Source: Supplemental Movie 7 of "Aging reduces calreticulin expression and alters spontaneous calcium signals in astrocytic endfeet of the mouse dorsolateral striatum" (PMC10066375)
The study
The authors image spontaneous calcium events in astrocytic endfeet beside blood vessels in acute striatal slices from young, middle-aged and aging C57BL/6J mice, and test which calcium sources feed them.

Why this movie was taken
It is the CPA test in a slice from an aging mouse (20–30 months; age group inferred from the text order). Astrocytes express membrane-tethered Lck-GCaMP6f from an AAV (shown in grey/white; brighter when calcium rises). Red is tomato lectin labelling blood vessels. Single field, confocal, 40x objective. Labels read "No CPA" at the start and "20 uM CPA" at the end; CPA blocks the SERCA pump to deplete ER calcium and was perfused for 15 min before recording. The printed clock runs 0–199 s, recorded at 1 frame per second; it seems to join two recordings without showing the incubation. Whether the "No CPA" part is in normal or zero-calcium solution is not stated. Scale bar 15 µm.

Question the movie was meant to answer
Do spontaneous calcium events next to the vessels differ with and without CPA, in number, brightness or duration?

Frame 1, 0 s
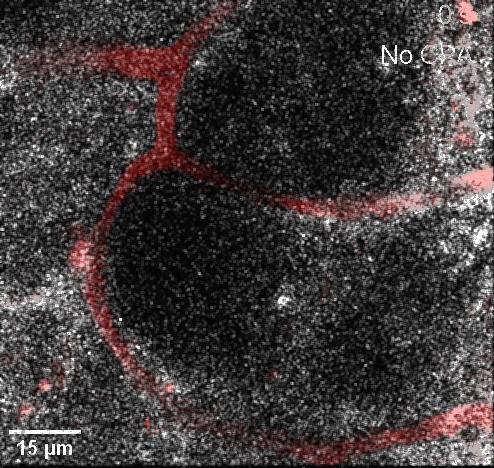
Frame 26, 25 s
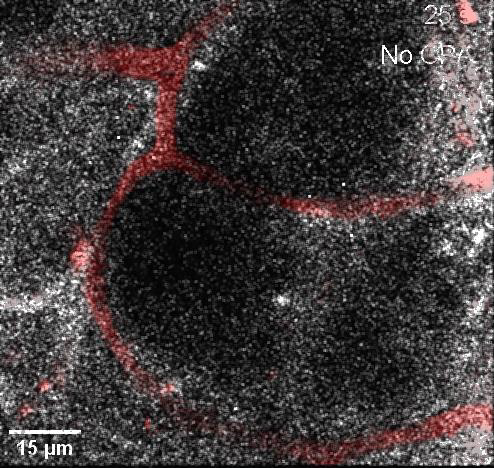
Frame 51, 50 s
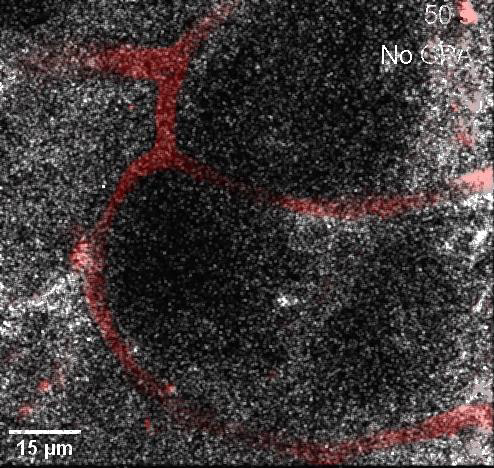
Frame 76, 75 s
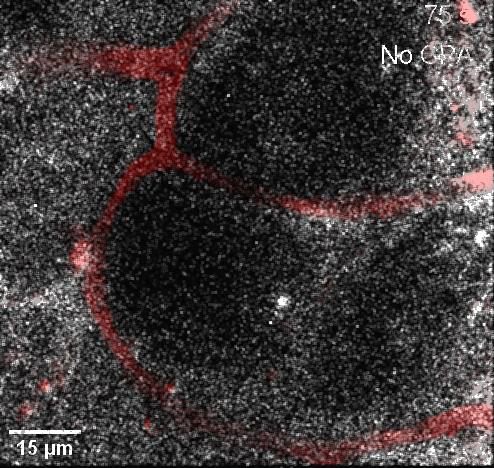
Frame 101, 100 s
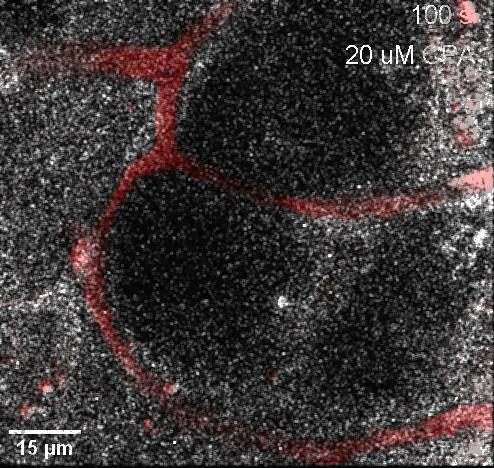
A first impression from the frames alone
Three repeating endfoot sites stop firing together in the CPA recording while other astrocyte signals continue. Seen: the three sites give 11 clear events in the first 100 s and none in the following 99 s, while the left-hand process and small neuropil spots still change. The silence spans roughly three to four former intervals. Established: CPA blocks SERCA, so the ER store runs down. Inference: large endfoot events here probably need a filled ER more than the smaller events do. A changed focal plane, rundown or slice decline could also silence them, and there is no vehicle recording.

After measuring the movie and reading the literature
Draining internal calcium stores silences vessel-side astrocyte signals
In a brain slice from an old mouse, 3 of 3 patches of astrocyte beside capillaries flashed with calcium every 20 to 40 seconds before a store-emptying drug and not at all in the 99 seconds recorded after it, which is the result the paper itself reports; other parts of the same astrocytes quietened too.

First, what could not be tested. The movie has no vehicle, washout or z-stack, 15 minutes are missing at its join, and none of these was found in the paper. The cause of the silence therefore cannot be proved from this clip.

What is seen is clear. Three of three endfoot sites beside capillaries pulsed before CPA, about 10-11 events in 100 s, and none pulsed in the 99 s after. Both sides of the vertical capillary rose together. Adding each site's own event back to the later trace recovers it every time at half size and usually at 0.3 size, but not reliably at 0.2, so small residual events are not excluded.

Several measurements speak against a clean reading. Tissue moved about 16 px at the join, and fine texture matches only 0.61 after alignment against 0.94 within the first half. The red vessel is a still picture over both halves, which hides this. All four CPA movies moved at the join and neither zero-calcium control did. One control, Movie 2, declined without CPA.

Other measurements favour the drug. Vessel-side active tiles fell 43 to 0, 44 to 0 and 117 to 4 in Movies 7, 6 and 5, even with the vessel mask moved with the tissue; Movie 5 moved only about 6 px. The aging zero-calcium slice, Movie 3, kept firing (75 to 89). Store depletion remains the best explanation, at about 80%.

The reader's contrast, that other astrocyte signals continue, does not hold as stated. The left process fell from three peaks to one slow rise. Raw counts did suggest that more activity survives away from vessels. But following the same places gives near-total loss in both: 0/43, 0/44 and 2/117 beside vessels, 0/13, 13/260 and 19/392 elsewhere. What remains is mostly weak, at new places, in a changed view. Vessel share does drop more than under random mask placement (p = 0.001, 0.005, 0.054), but on few independent events, so I keep it only as an unlikely lead.

The main result is the paper's own: this movie is cited for a 74% fall in event frequency in aging mice, Fig. 4 plots a rhythmic trace going flat, Fig. 3 shows the zero-calcium contrast and Fig. 9 the mitochondrial counterpart. The nearest other paper opened describes age changes by compartment without a CPA test in the passages read. Verdict: real silence at the three endfeet, already reported; selective endfoot dependence is not shown.

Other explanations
1) Focus or tissue change alone: about 10% as the whole cause, and surely a contributor. For: texture match only 0.61. Against: no event in the vessel band even with the mask moved; Movie 5 moved only about 6 px and still fell 117 to 4. 
2) Rundown or bleaching: about 8%. For: Movie 2 halves away from vessels without CPA. Against: Movie 3 does not decline; baselines do not all drop. The controls' delay is not known to match 15 min. 
3) Chance silence: under 2%; 99 s is three to four intervals at each of 3 sites. 
4) CPA quietens all compartments alike, as opposed to endfeet selectively: about 80% and preferred over the first reader's compartment inference. For: same-place survival is near zero everywhere: vessel 0/43, 0/44, 2/117; elsewhere 0/13, 13/260, 19/392 tiles in Movies 7, 6, 5. Against: vessel share of active tiles falls more than under random mask placement (p = 0.001, 0.005, 0.054), but there are few independent events (3 vessel events in Movie 6) and the post-CPA absence near vessels alone is what chance gives (p = 0.36, 0.11, 0.41).

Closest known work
PMC10066375 (source, opened) is the nearest: same drug, same movie, same endfoot silence. Left as new: only the comparison with the rest of the field, which did not hold up. 
PMC9650392 (opened by keyword): endfeet and other compartments change differently with age in vivo; no CPA test in the passages read; it cites Bonder and McCarthy 2014 for IP3R2-mediated transients being absent from endfeet, which speaks against a simple IP3R2 mechanism here. 
PMC8533159 (review, opened by keyword): local calcium events in processes and endfeet with outside-calcium pathways; its reference list includes Srinivasan 2015 and Dunn 2013, which I did not open. 
PMC5330534 (abstract only): model of store-based and influx-based signals in separate parts of astrocytes.

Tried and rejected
Fixed dF/F on small tiles: dropped, dark tiles crossed it by noise (784 versus 750 of 870). Replaced by noise-scaled peaks with an inverted-trace control, which is not clean in every movie (Movie 6 before CPA: 44 of 1,300 elsewhere; Movie 5 before CPA: 23 of 220 beside vessels), partly because real events distort the trend. Misplaced ROIs: sliding windows and a moved vessel mask did not bring events back. Insensitive detector: rejected for events of at least about 0.3 size. Compartment selectivity: looked real in raw tile counts, failed the same-place test. Movie 11: 15 to 2 active tiles of 1,443, too weak to carry weight. Literature searches for CPA and endfeet gave only the source as a direct match.

